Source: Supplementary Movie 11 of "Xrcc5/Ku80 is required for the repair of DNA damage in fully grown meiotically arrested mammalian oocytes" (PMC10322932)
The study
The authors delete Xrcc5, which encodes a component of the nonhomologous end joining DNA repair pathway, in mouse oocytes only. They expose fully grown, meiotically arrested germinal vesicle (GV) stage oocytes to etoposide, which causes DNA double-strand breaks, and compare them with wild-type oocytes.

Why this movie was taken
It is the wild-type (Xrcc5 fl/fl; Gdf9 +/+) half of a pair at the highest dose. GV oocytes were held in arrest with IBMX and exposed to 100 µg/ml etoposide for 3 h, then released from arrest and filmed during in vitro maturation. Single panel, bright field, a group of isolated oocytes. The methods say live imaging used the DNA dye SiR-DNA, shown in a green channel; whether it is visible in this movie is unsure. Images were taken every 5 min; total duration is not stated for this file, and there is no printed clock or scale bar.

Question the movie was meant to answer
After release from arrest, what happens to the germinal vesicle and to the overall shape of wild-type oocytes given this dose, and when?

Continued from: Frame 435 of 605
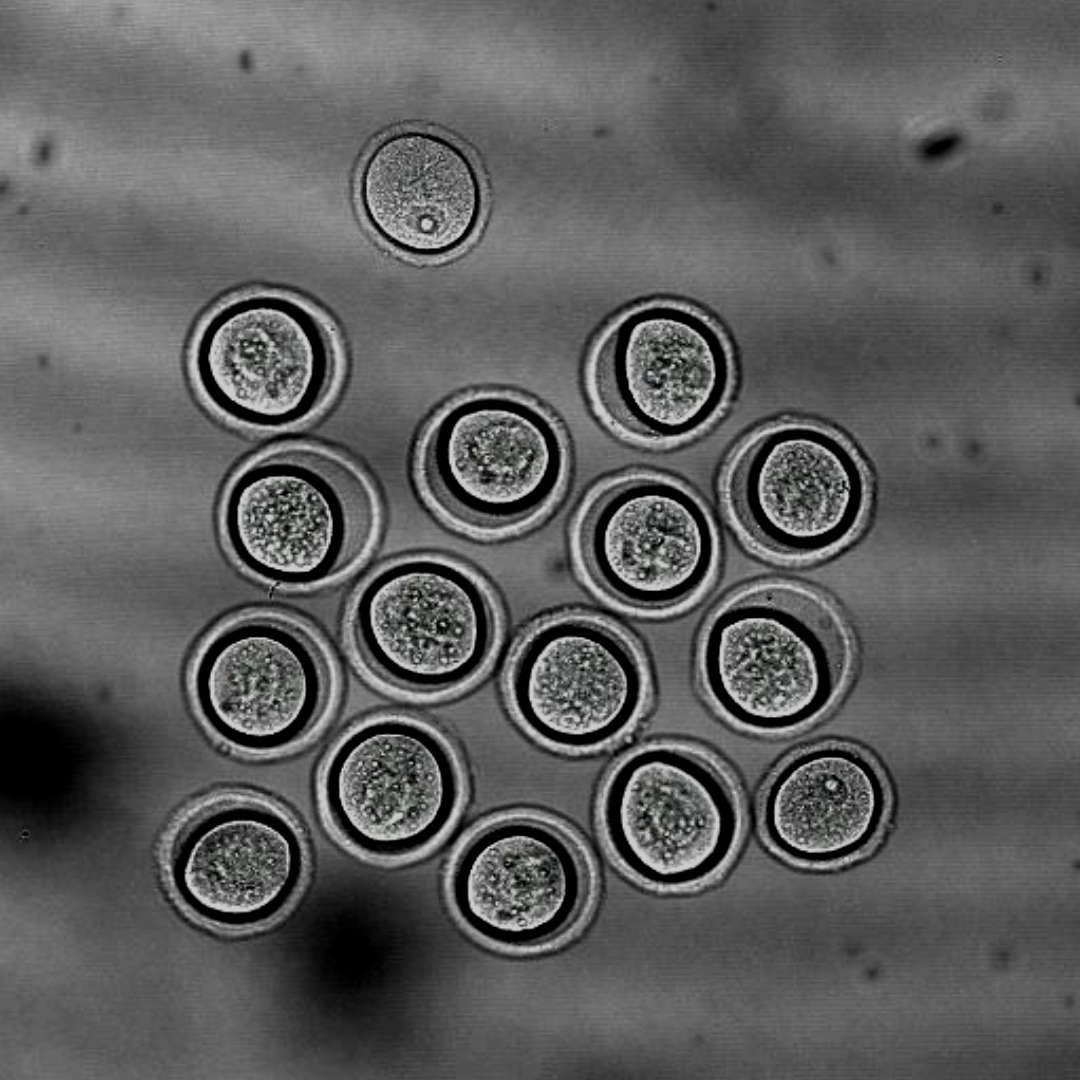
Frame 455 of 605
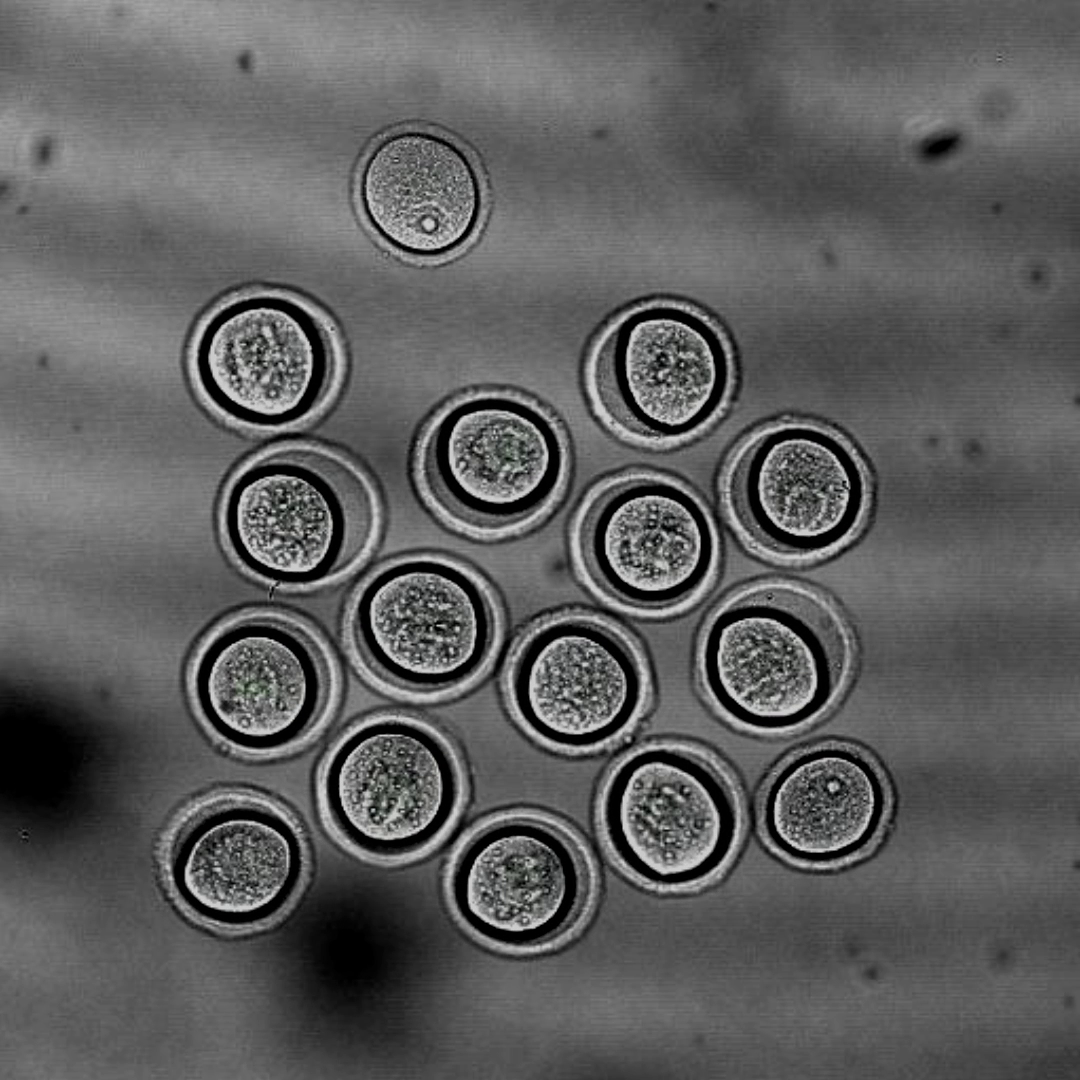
The fourteen oocytes past germinal vesicle breakdown remain undivided at about 11 h on the 15 min estimate, with no furrow, polar body or lysis. That is about when the typical untreated oocyte in this study divides, so a delay is becoming likely. Their cytoplasm still turns over. In the oocyte left of centre dark granules line up in short parallel streaks, the upper-left cell's central cluster loosens, and in the right-edge oocyte an arc begins to enclose an off-centre zone, possibly a displaced spindle. The right-hand oocyte's outline continues to round up.

Faint specks, possibly SiR-DNA, lie mid-cell in the left-edge, round top-centre and lower-centre oocytes. The prophase-arrested isolated oocyte also has such signal at its centre, away from its nucleolus, so it cannot be read as chromatin.

The fine line across the isolated oocyte is gone, so a stable cytoskeletal bundle looks unlikely. A curved line lies beside its nucleolus, on the side facing the cell centre, and could be the edge of an intact germinal vesicle or a focus-dependent fold of membrane. Both prophase oocytes keep their nucleoli, consistent with continued arrest.

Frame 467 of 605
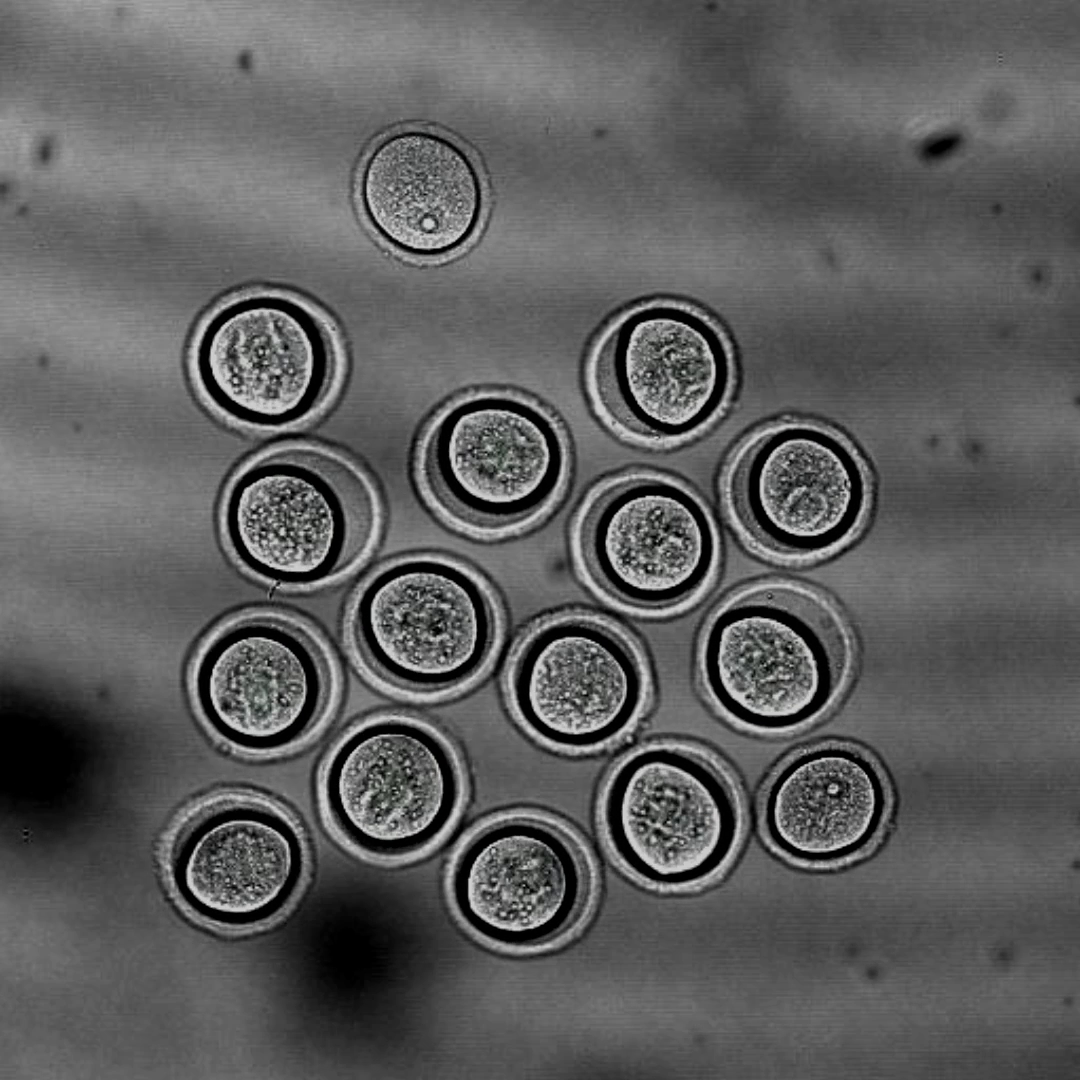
The fourteen oocytes past germinal vesicle breakdown remain undivided at about 11.5 h on the 15 min estimate, with no furrow, polar body or lysis. In the oocyte left of centre the parallel granule streaks become less distinct, while curved streaks appear in the lower half of the upper-right oocyte and along one side of the upper-left one. The right-edge oocyte keeps an arc of granules around an off-centre zone. In this study's untreated oocytes rings persist close to division, so a spindle there is possible, but passive clustering looks the same. The cortices change little, and the right-hand one has lost most of its indentation.

The faint mid-cell specks flicker and weaken in the left-edge oocyte, so they are poor evidence for central chromatin.

The isolated and lower-right oocytes keep distinct nucleoli and probably remain in prophase arrest. The curved line beside the isolated oocyte's nucleolus fades although the nucleolus stays put, so it was more likely a focus-dependent feature than a reliable view of the nuclear edge.

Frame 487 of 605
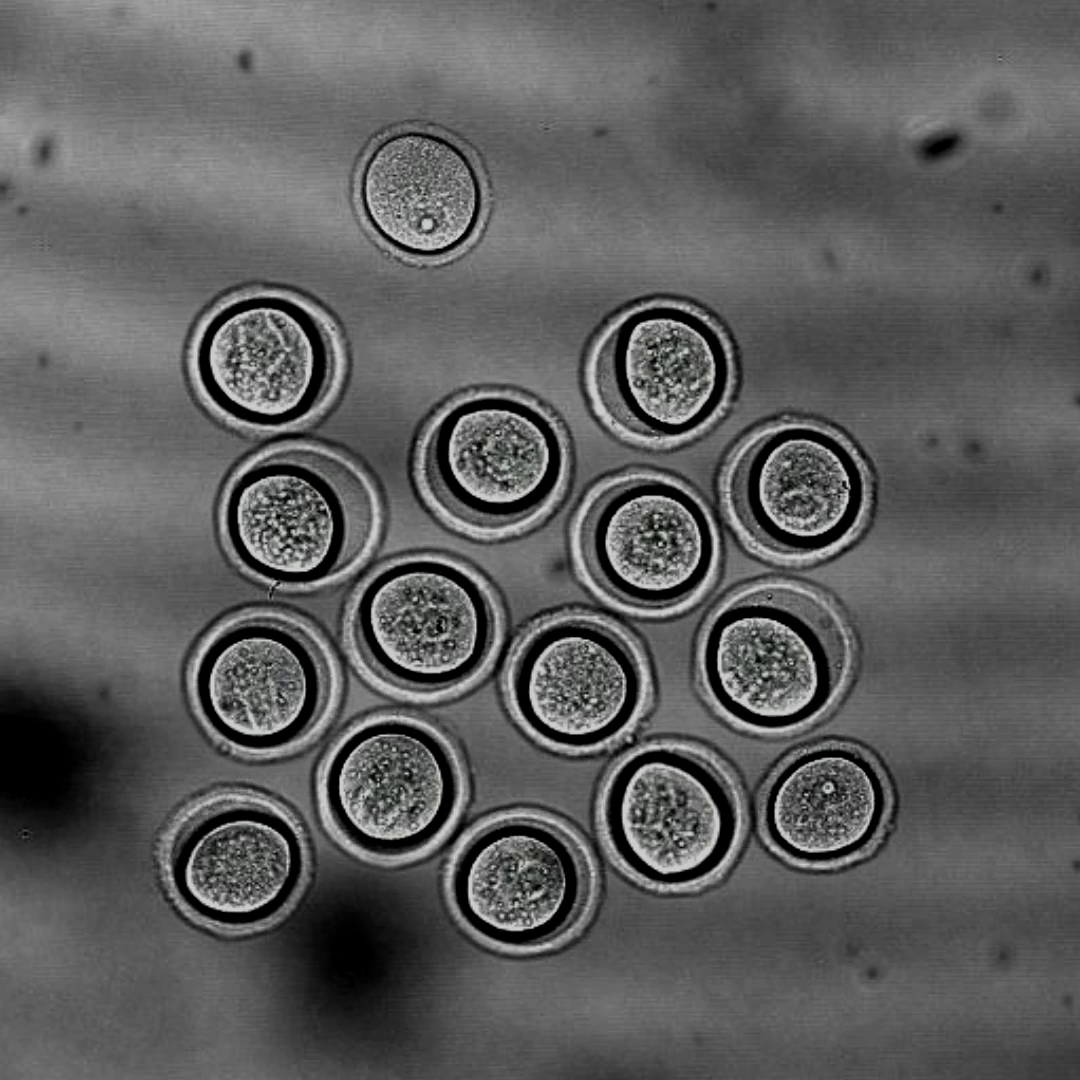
The fourteen oocytes past germinal vesicle breakdown are late for the first division at about 12 h on the 15 min estimate, with no furrow, polar body or lysis; by this time more than half of this study's untreated oocytes have extruded one. In other work etoposide at this dose lets under a fifth divide, through the spindle assembly checkpoint (PMC4667640), so that checkpoint is the likely cause here.

Their organelles keep rearranging. In the upper-left oocyte the streaks along one side lose definition, the upper-right cell's streaks break into scattered granules, and a short straight streak sharpens in the left-edge cell. These turn over between images and differ from cell to cell, so they more likely reflect transient organelle alignment than a spindle axis. The right-edge oocyte is the exception: its granules still outline a zone nearer one side of the cell, which could be an off-centre spindle or a stable organelle cluster.

The isolated oocyte keeps a sharp nucleolus in fine cytoplasm. The lower-right one's nucleolus shifts slightly and looks fainter, as it has before without disappearing, so both cells probably remain in prophase arrest.

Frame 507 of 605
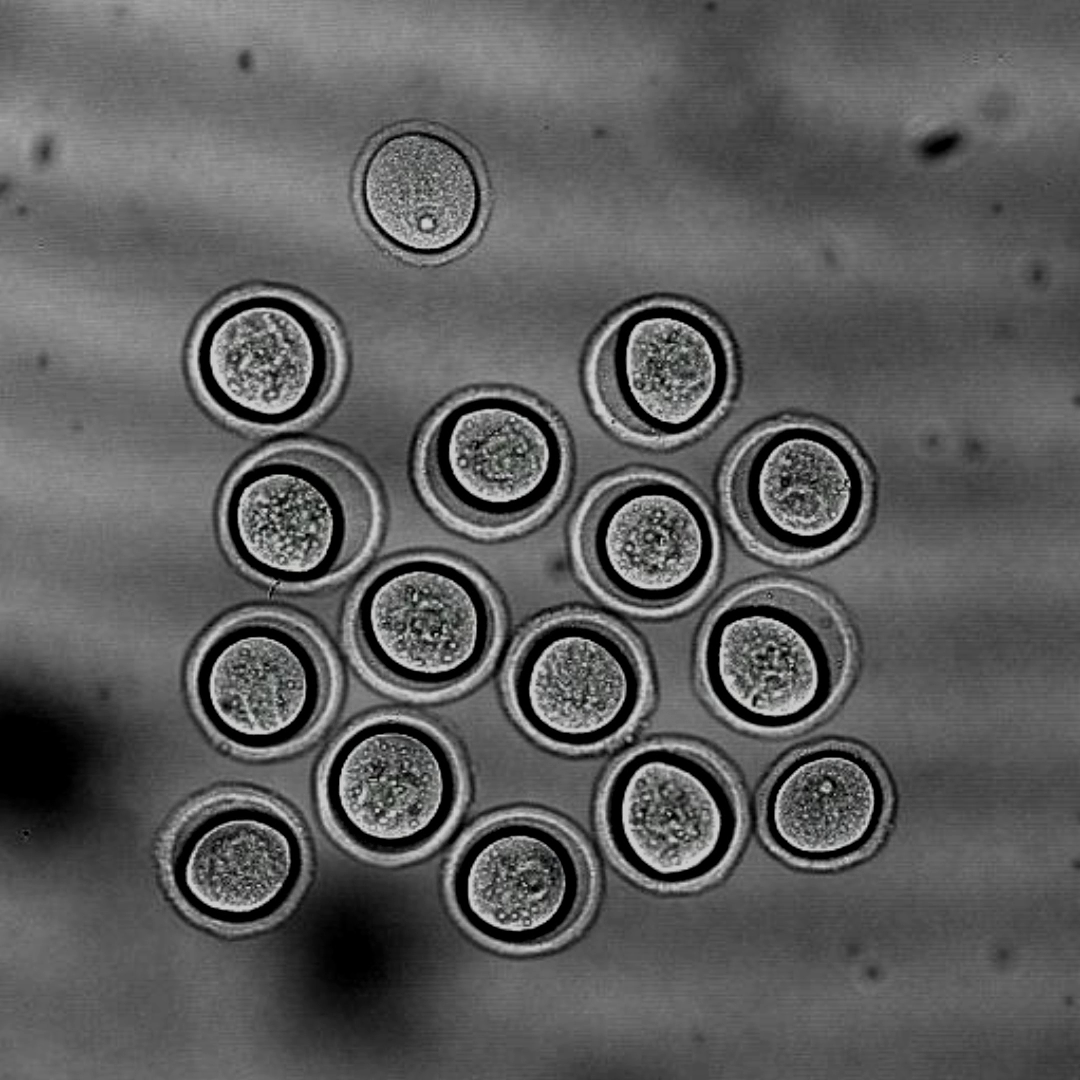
The fourteen oocytes past germinal vesicle breakdown stay undivided at about 12.25 h on the 15 min estimate, with no furrow, polar body or lysis. Only one new image falls in this interval, and it shows organelles re-sorting under a little-changed cortex. The upper-left oocyte loses its streaks to scattered granules, whereas the left-edge cell keeps short streaks near its lower side, and the right-edge one keeps its off-centre zone. In the bottom oocyte, coarse granules lie along the lower side, leaving a darker, off-centre patch partly edged by granules. That patch could be a zone from which organelles are excluded, such as around a spindle or chromosome mass, but local clustering looks the same, and no chromosomes are resolved. The cells have probably kept transport while the machinery for anaphase stays blocked.

The isolated oocyte's nucleolus remains sharp and in place. The lower-right oocyte's nucleolus also persists, so its fainter appearance in the last note was not the start of breakdown, and two of sixteen still appear prophase-arrested.

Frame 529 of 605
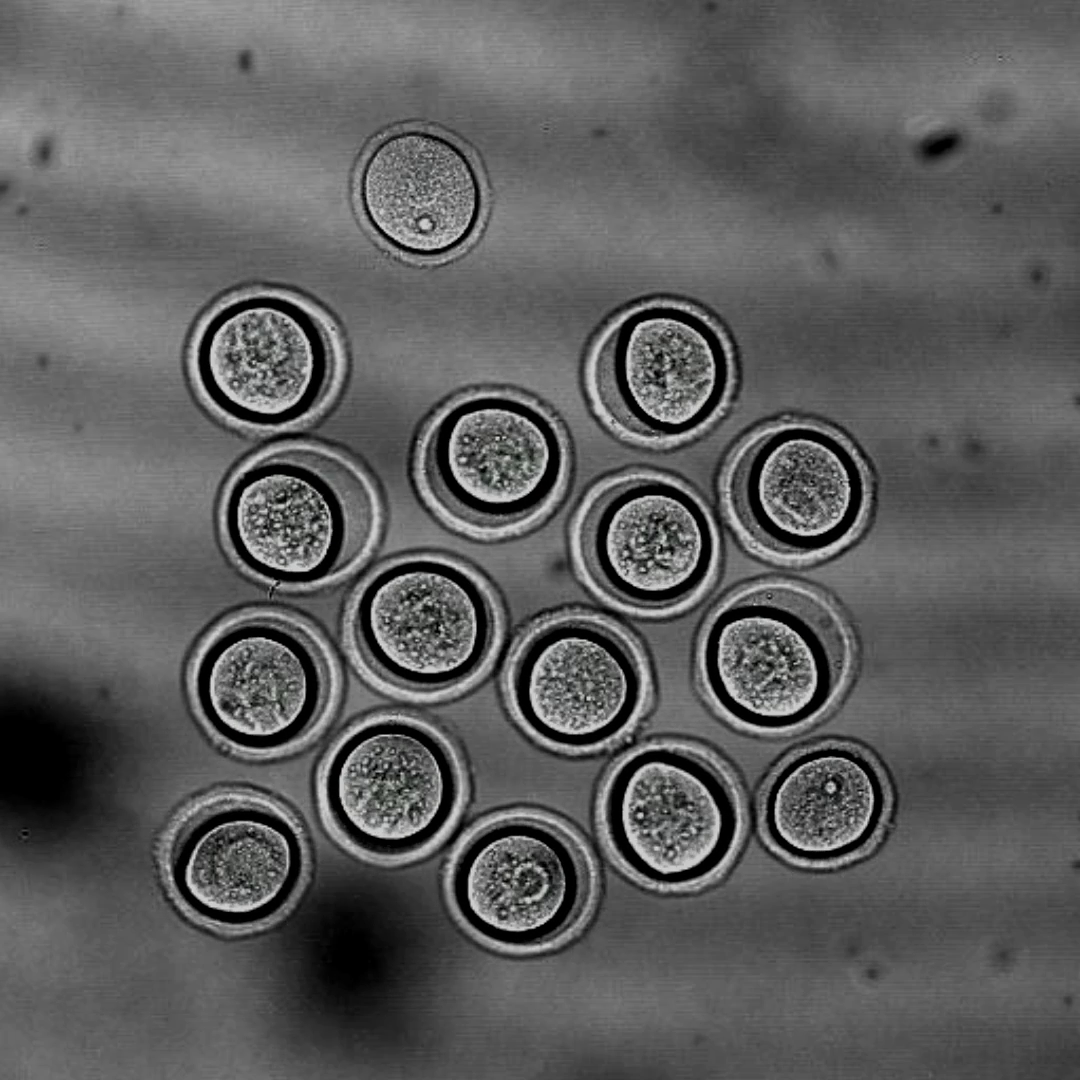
The fourteen oocytes past germinal vesicle breakdown are still undivided at about 13 h on the 15 min estimate, with no furrow, polar body or lysis. Nine of twelve untreated oocytes in this study have extruded a polar body by this time, so a block now fits much better than a slow division. In the bottom oocyte, the off-centre dark patch gains a clear, curved granular outline that grows through all three new images in the same part of the cell. That persistence makes a real compartment likelier than a chance granule cluster: organelles may be packed around a spindle or chromosome mass, as in the earlier rings, or a vacuole may be forming. It is not a re-formed germinal vesicle on this evidence, since no nucleolus appears in it.

Elsewhere, granule patterns still turn over. The left-edge oocyte loses most of its short streaks, and the upper-right cell's curved bands break into scattered granules. The upper-left and bottom oocytes are now nearly round again.

Both prophase oocytes keep their nucleoli. The lower-right one's shifts slightly, as before, without signs of breakdown.

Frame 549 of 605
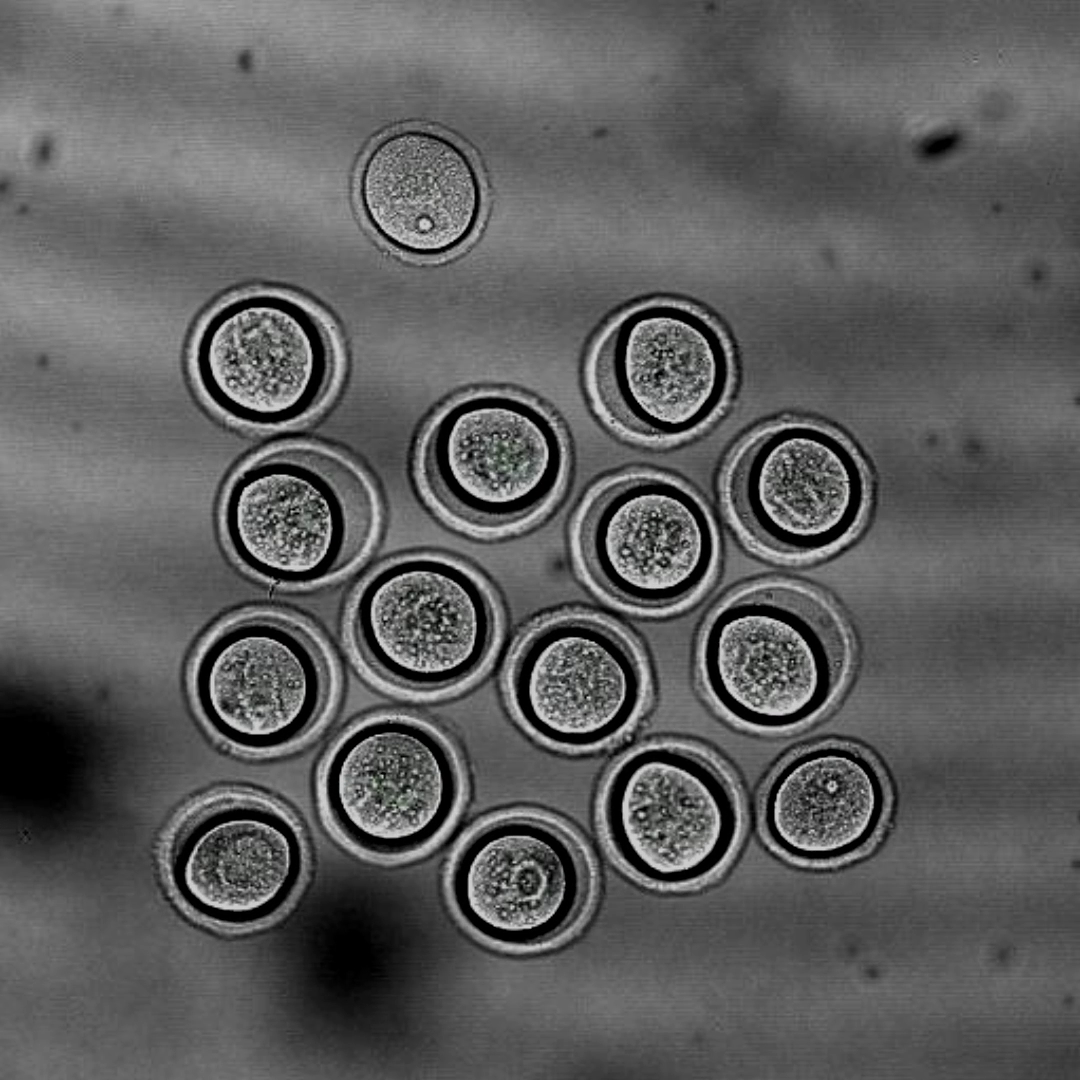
The fourteen oocytes past germinal vesicle breakdown remain undivided at about 13.25 h on the 15 min estimate, with no furrow, polar body or lysis. Only one new image falls in this interval. In the bottom oocyte, the compartment becomes rounder and more completely outlined, and small granules seem to lie inside it. The boundary is built of granules, like the rings seen earlier in several neighbours and in this study's untreated oocytes, so organelles packed around a spindle or chromosome mass remain a good reading; a vacuole or other membrane-bound body is also possible. A re-formed nucleus is less likely, because the inner granules are too indistinct to call a nucleolus and no chromatin is resolved.

The left-edge oocyte's granules line up in upright streaks, so transport or drift continues under a little-changed cortex. The faint specks in the round top-centre and lower-centre oocytes are diffuse, show no metaphase plate and occur in prophase cells too, so they do not report chromosome position.

The isolated and lower-right oocytes keep their nucleoli, consistent with continued prophase arrest.

